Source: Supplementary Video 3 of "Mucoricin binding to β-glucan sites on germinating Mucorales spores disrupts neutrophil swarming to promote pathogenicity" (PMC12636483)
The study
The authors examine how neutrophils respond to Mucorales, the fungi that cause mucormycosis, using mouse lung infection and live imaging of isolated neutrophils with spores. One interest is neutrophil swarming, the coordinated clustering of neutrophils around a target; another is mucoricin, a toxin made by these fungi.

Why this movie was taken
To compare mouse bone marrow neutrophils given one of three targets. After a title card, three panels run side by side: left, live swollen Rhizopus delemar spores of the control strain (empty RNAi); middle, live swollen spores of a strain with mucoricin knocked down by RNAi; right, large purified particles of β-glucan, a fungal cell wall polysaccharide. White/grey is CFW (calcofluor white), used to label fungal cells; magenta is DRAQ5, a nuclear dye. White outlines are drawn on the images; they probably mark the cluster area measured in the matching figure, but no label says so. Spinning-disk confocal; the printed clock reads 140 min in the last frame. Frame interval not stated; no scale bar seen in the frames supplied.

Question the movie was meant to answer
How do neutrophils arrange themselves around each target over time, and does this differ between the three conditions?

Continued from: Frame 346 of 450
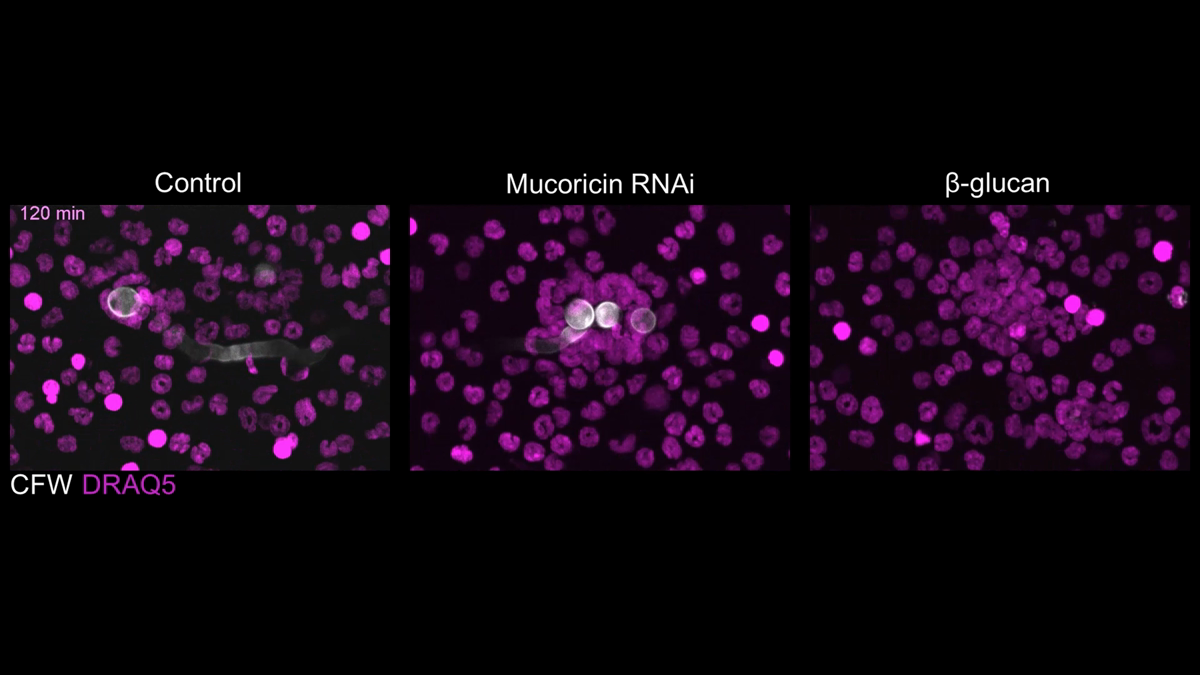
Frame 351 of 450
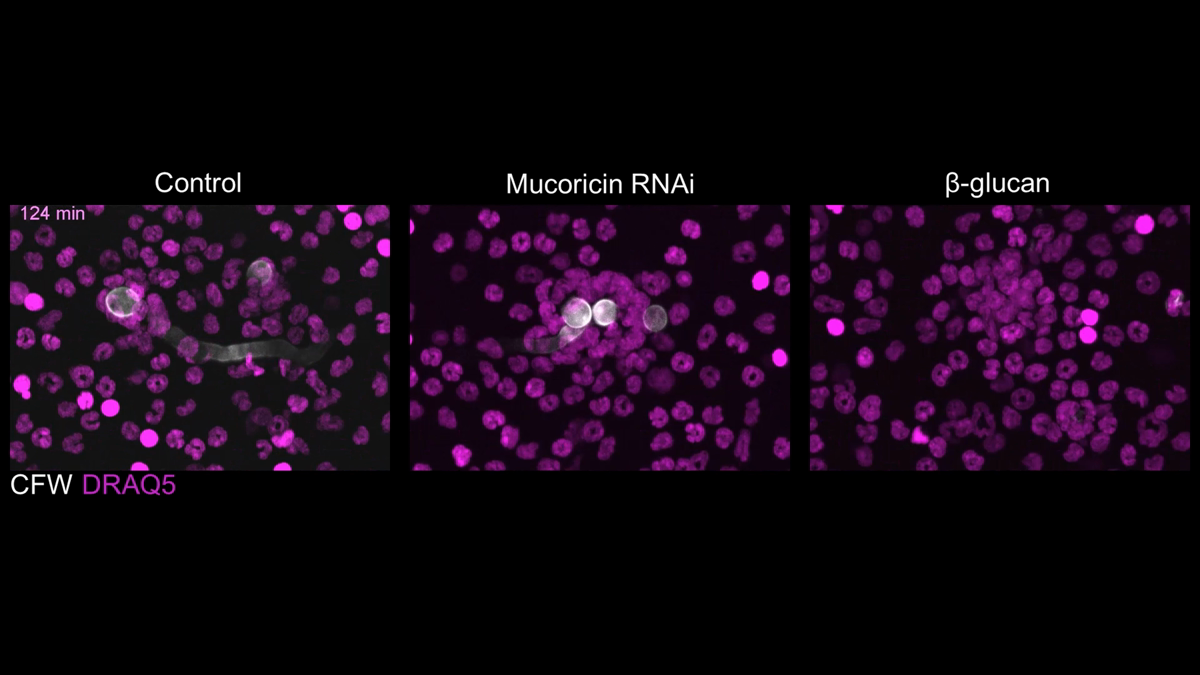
Neutrophils around the β-glucan are loosening at the rosette's edge while its core holds: between 120 and 124 min, overlapping rim nuclei separate into single ring-shaped or lobed ones, so these cells look mobile rather than dying. The two bright, compact nuclei there also shift, but keep their round shape, perhaps because crawling neighbours push them. At the field's edge, CFW signal still overlaps one nucleus, possibly a neutrophil holding a glucan fragment small enough to engulf, though one plane cannot show uptake.

Control neutrophils keep their small collar on the main spore. A second spore body, faint at 120 min, is clearer now with a few nuclei packed below it, so its local contacts may partly reflect a focus shift. Neither site builds a large swarm.

The knockdown swarm stays dense around the pair, but the third spore moves outward by about half its diameter, so the inward drag I proposed is not steady; jostling by crawling cells fits as well.

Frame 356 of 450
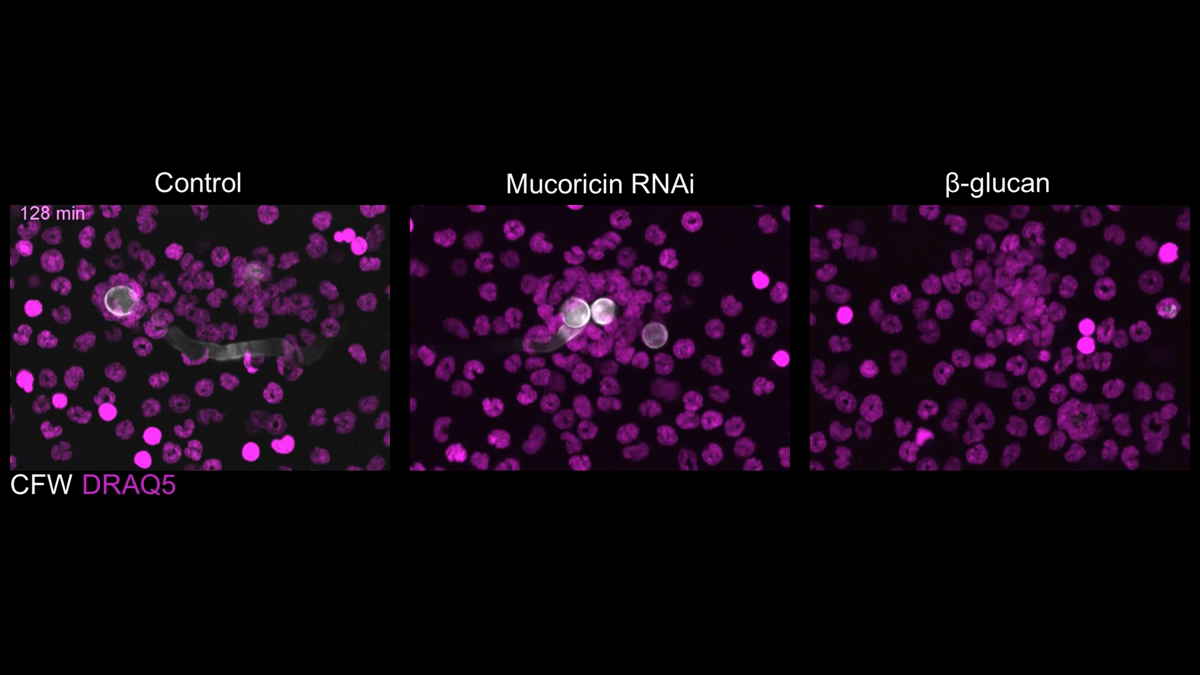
Neutrophils in the knockdown swarm are keeping their hold on the spore pair but not on the third spore, which moves outward again and now lies beyond the dense pack with only a nucleus or so against it. Two outward steps in a row make progressive capture by dragging unlikely; weak adhesion and pushing by crawling cells fit better. The swarm's persistent centre is the pair with its germ tube.

Control neutrophils keep their collar on the main spore, while those below the second spore body spread into a loose group reaching toward the first. That spore body is faint again, so focus may contribute, but packing between the two sites remains weak.

The β-glucan rosette stays packed while single cells shift along its rim. At the field's edge, CFW signal moves with one neutrophil's ring-shaped nucleus and now overlies its centre, strengthening the case that this cell carries a fragment, either engulfed or attached to its surface.

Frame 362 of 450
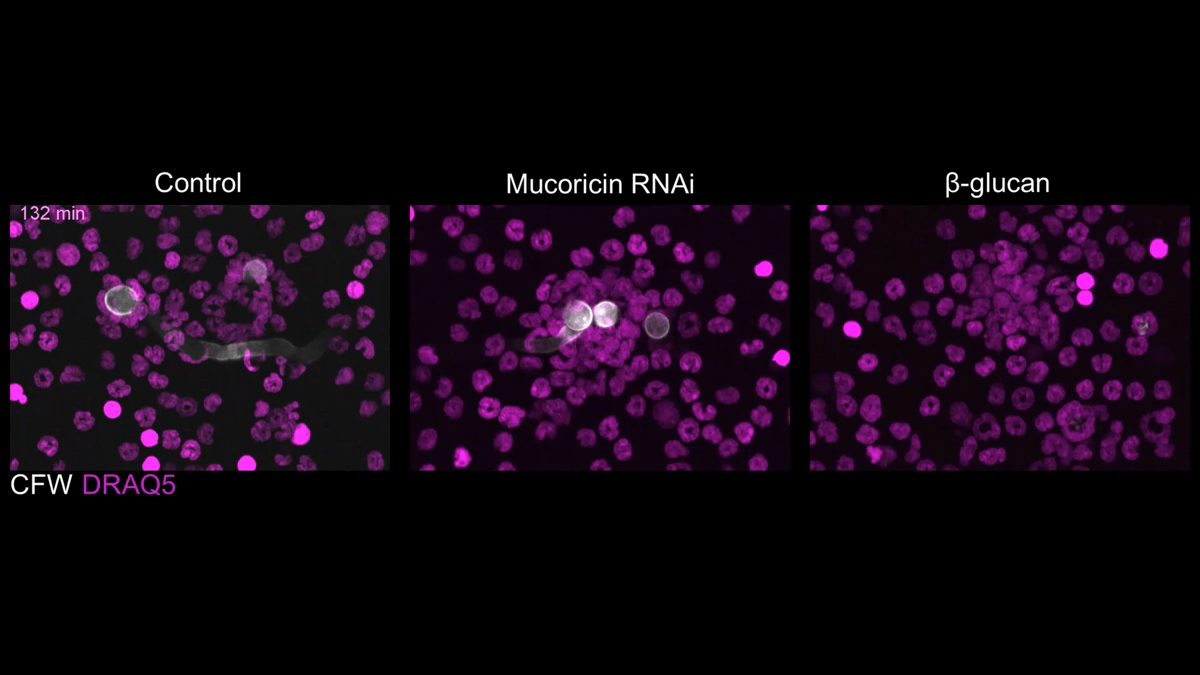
Neutrophils carrying or pushing small objects are the clearest change over these 4 min. Near the β-glucan rosette, the CFW-positive fragment travels about one and a half nuclear widths toward the cluster and stays over the centre of what looks like the same ring-shaped nucleus. This further supports its being carried, engulfed or surface-bound. The two bright, compact nuclei beside the rosette move together by more than two nuclear widths while staying round and touching. Other bright nuclei move in different directions, so this is not stage drift; crawling neighbours probably shove or drag these inert cells. The rosette and second group both persist, the second as a tight ring of nuclei around its CFW flecks.

In the knockdown swarm, neutrophils stay packed around the pair. The third spore stops moving outward and remains just beyond the pack, so jostling explains its path better than capture or expulsion.

Control neutrophils bend into an open loop below the second spore body, which is clearer again, and keep their collar on the main spore. They gather between the two sites without filling in, which fits weak cohesion.

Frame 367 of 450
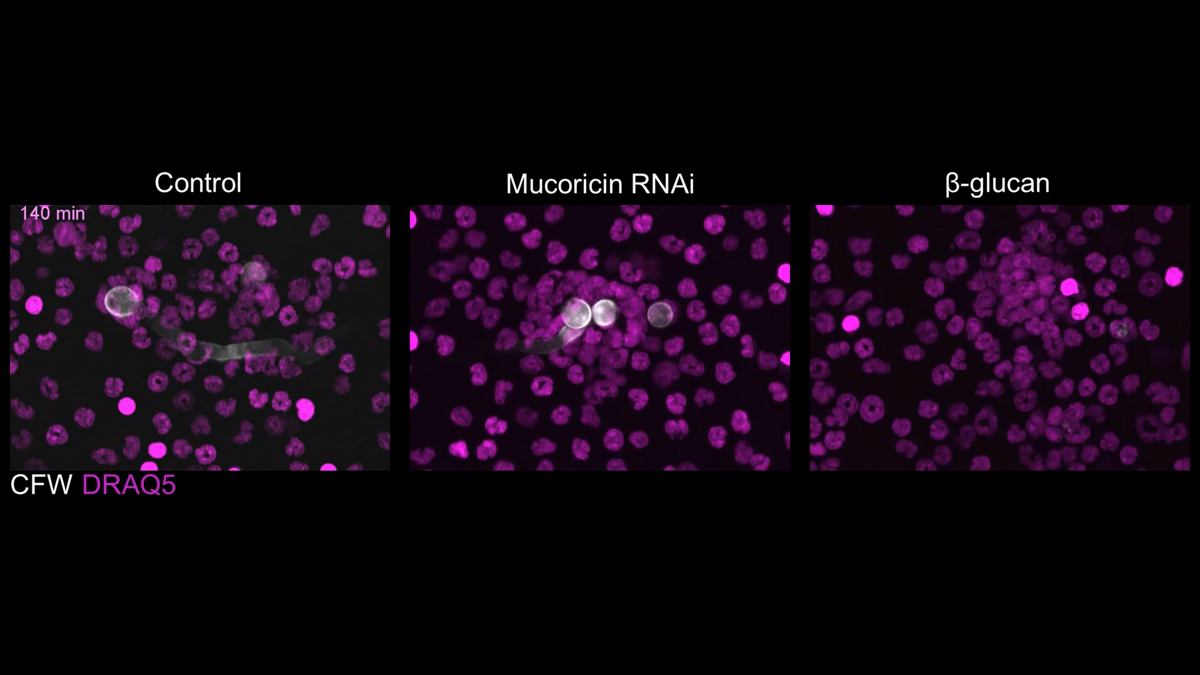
Neutrophils in the control keep regrouping without building a stable swarm. By 136 min the loop below the second spore body has broken into loose cells, and the separate knot away from the hypha is dispersing. By 140 min some neutrophils pack again under that spore body, and several lobed nuclei line up against the hypha. At the hyphal bend, one thin, crescent-shaped nucleus stays wrapped around the wall throughout, probably a neutrophil spread over a surface too large to engulf. Strong attachment therefore seems possible for single cells, while cohesion between cells stays weak. The main spore keeps its collar.

In the knockdown, neutrophils remain densely packed around the pair. The third spore, dimmer at 136 min probably because of focus, holds its place outside the pack.

Around β-glucan, the second group still rings its CFW flecks at 136 min and then opens by 140 min into separate lobed or ring-shaped nuclei, with about five left around the flecks. The rosette loosens but persists, so glucan-driven clusters also turn over. The CFW fragment moves slightly farther toward the rosette, still beside or over a nucleus, consistent with carriage by a neutrophil.

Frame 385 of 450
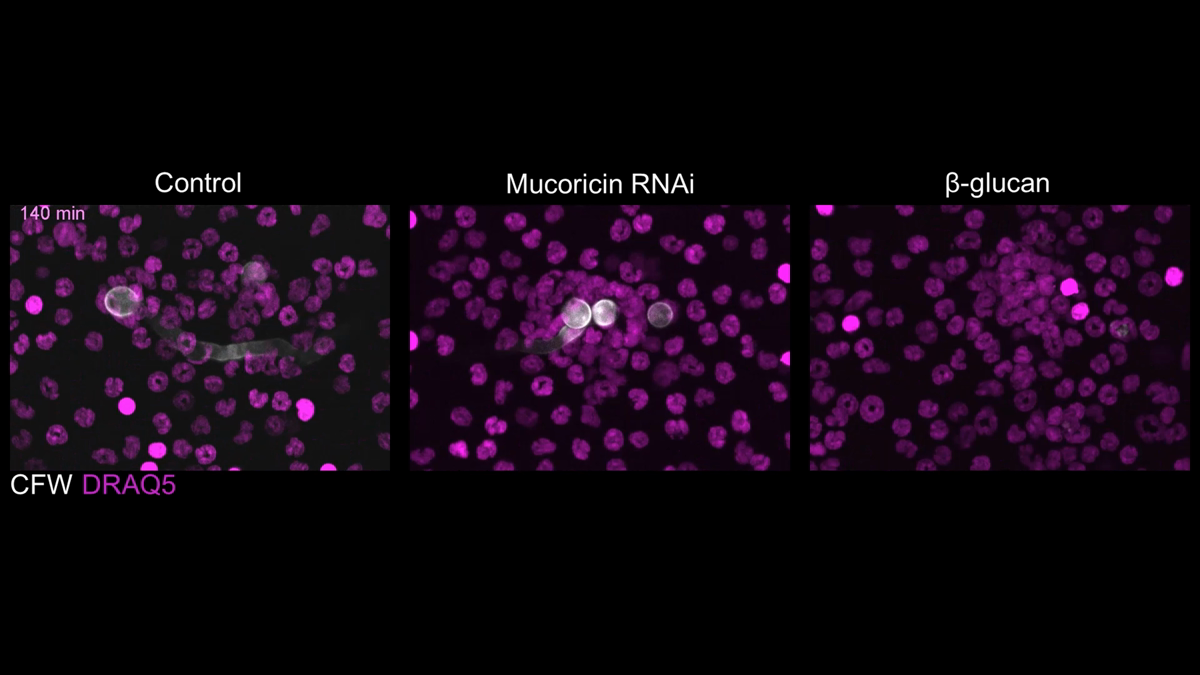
The neutrophils show no new behaviour here: the clock stays at 140 min and every nucleus, spore and hypha keeps its place in all three panels. Because these cells were crawling and exchanging places up to this time point, the stillness is a held final image, not arrest, death or a stabilized swarm.

As an endpoint, neutrophils are packed several cells deep around the knockdown spore pair, form a broad rosette with a looser surround on β-glucan, and in the control keep only a small collar on the spore plus loose groups near the second spore body and along the hypha. That ranking fits mucoricin limiting cohesion between neutrophils, but with one field per condition and no readout of leukotriene B4, adhesion or cell death, the mechanism stays a guess. Whether any fungus has been killed also remains unknown, since CFW labels wall whether the cell is alive or dead.

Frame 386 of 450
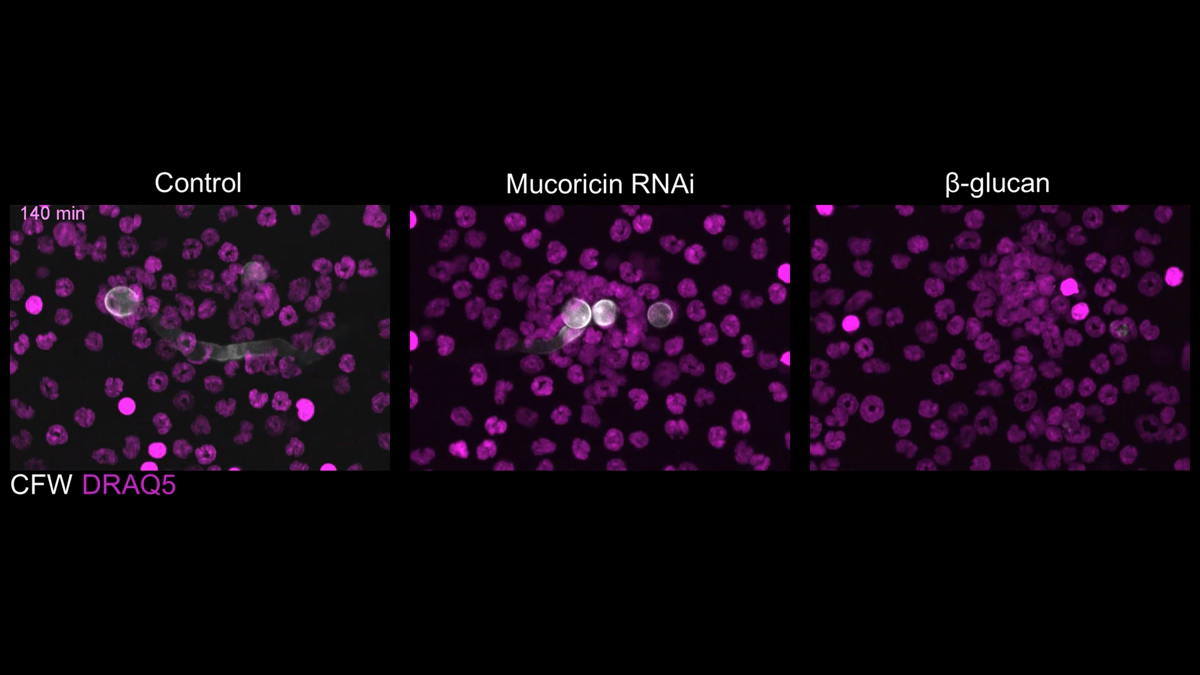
The neutrophils do nothing new here: the clock still reads 140 min and every nucleus, spore and hypha holds its place, so this remains the held final image and says nothing further about swarm stability or cell survival.

The still endpoint shows what remains of the second β-glucan group: about five neutrophils pressed around faint CFW flecks, with the others separate nearby, so it has shrunk to a core rather than vanished. These cells may be kept there by direct contact with glucan, probably through Dectin-1 or CR3, while those farther out drift off, much as the control collar stays on its spore while outer cells come and go. Near the rosette, the larger CFW fragment lies within the outline of one neutrophil's nucleus, which fits a particle carried in or on that cell, though a single plane cannot separate the two.

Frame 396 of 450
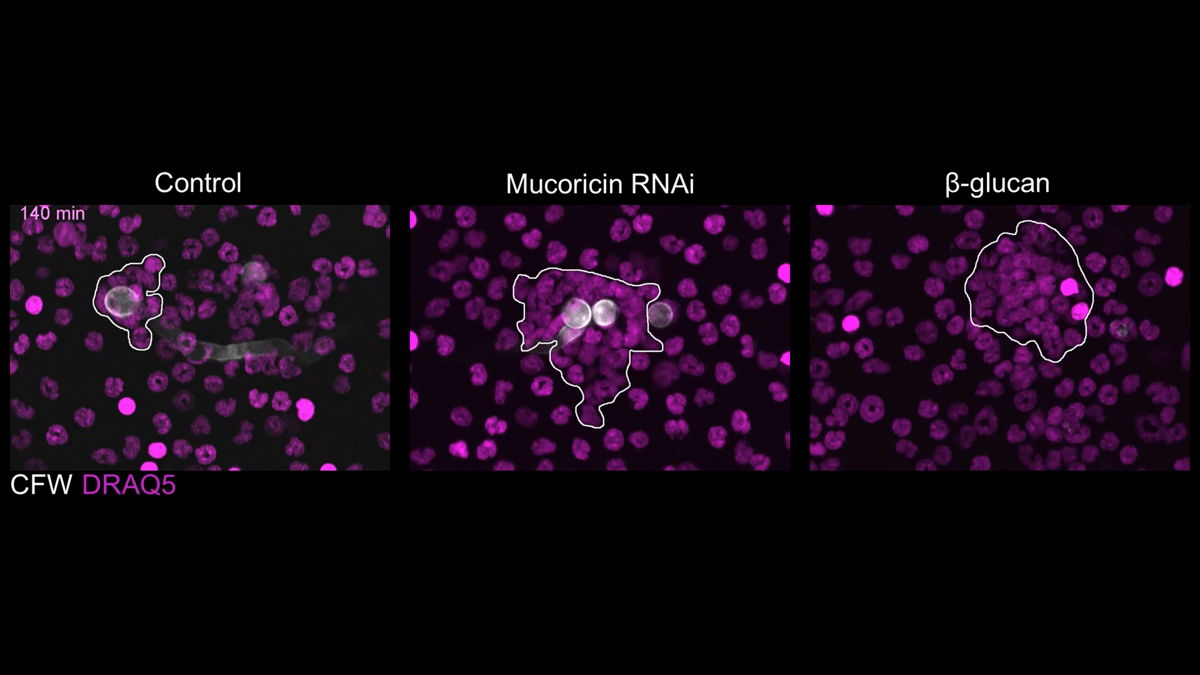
The neutrophils themselves do not change: the clock stays at 140 min and every nucleus and fungal wall holds its place. What is new is an outline in each panel, probably marking the cells the authors count as one connected cluster.

By that measure, control neutrophils form only a small collar of cells on the main spore, while the knockdown and β-glucan outlines each cover about three times that area. The knockdown swarm proves less compact than I implied, since its outline takes in a looser tail of cells reaching away from the spore pair, perhaps neutrophils joining or leaving. The third spore sits just outside its edge.

This supports weaker clustering in the control, but the neutrophils packed below its second spore body and along its hypha are left out, so local recruitment there is larger than the outline suggests. Area also includes the spores and the inert-looking bright nuclei on β-glucan, and misses stacked cells, so it measures spread rather than neutrophil number.

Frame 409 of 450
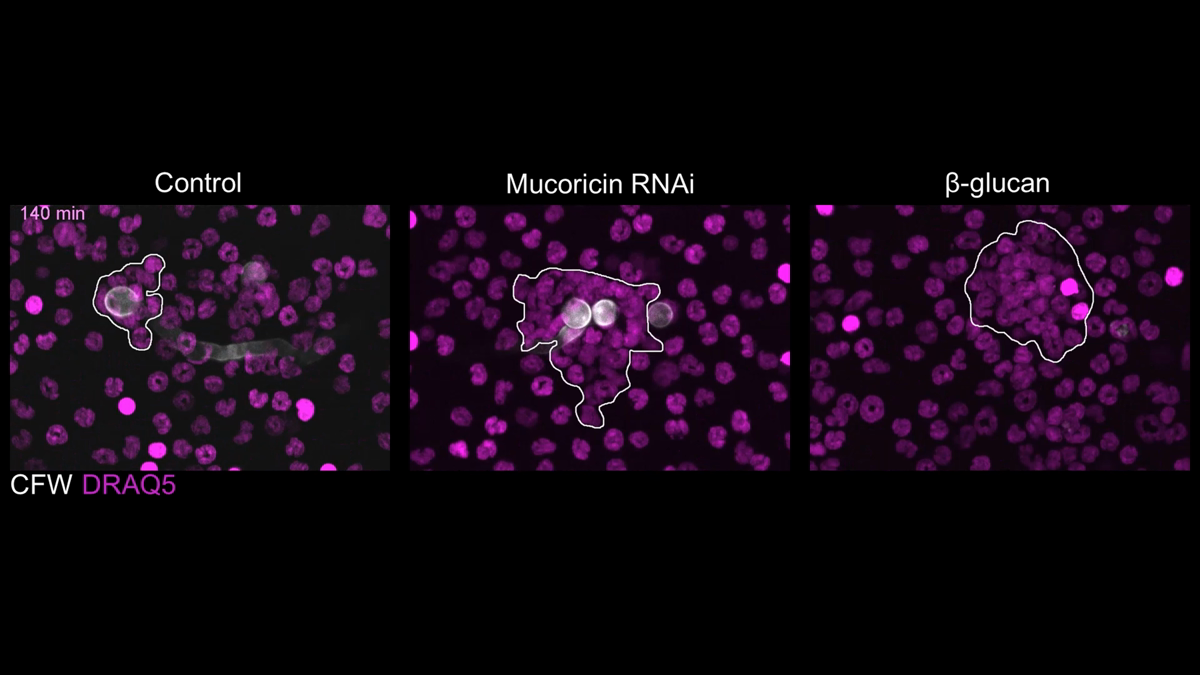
The neutrophils show no further change: the clock stays at 140 min, and every nucleus, fungal wall and cluster outline keeps its place, so this is still the held final image and adds nothing about swarm stability or survival.

The still view does sharpen one point about β-glucan. Inside the outlined rosette, neutrophil nuclei overlap heavily and many remain ring-shaped or lobed, with no obvious spread of the bright, compact form. Dense packing has therefore not brought visible mass nuclear condensation or chromatin release by this time, although DRAQ5 cannot exclude earlier stages of death. Most of these nuclei have little CFW signal beside them in this plane, which fits cells held partly by their neighbours, probably through adhesion or a local attractant, but glucan above or below the plane could also be holding them.

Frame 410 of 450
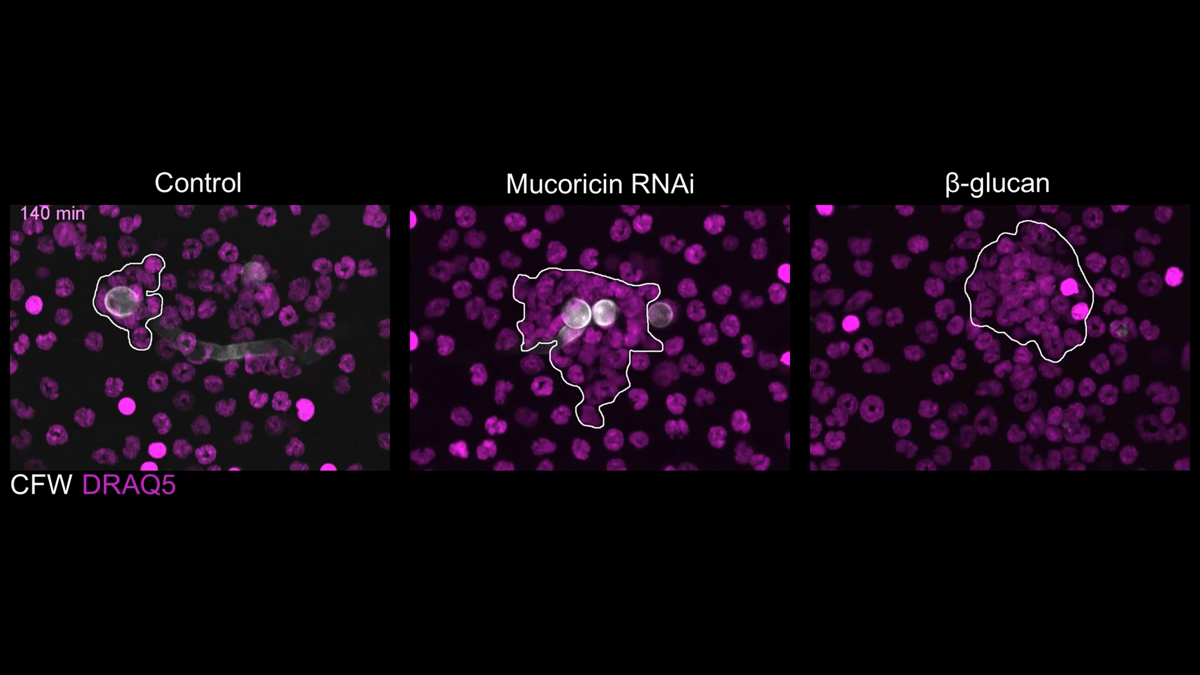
The neutrophils and fungi do not change: the clock stays at 140 min and every nucleus, spore and outline keeps its place, so this is still the held final image and says nothing more about recruitment, survival or killing.

The knockdown swarm's margin does qualify one earlier reading. I called its tail looser, but many nuclei there are dim, blurred and overlapping, so some of these neutrophils probably lie above or below the focal plane and the tail may be more stacked than it looks. Just outside the outline, neutrophils are mostly separate, with intact lobed or ring-shaped nuclei, even within a cell's width of the pack. Being close to the swarm is therefore not enough to hold them at this moment, which would fit a short-range attractant, desensitized receptors or a need for direct adhesion, though a still image cannot tell which cells were arriving, leaving or passing by.

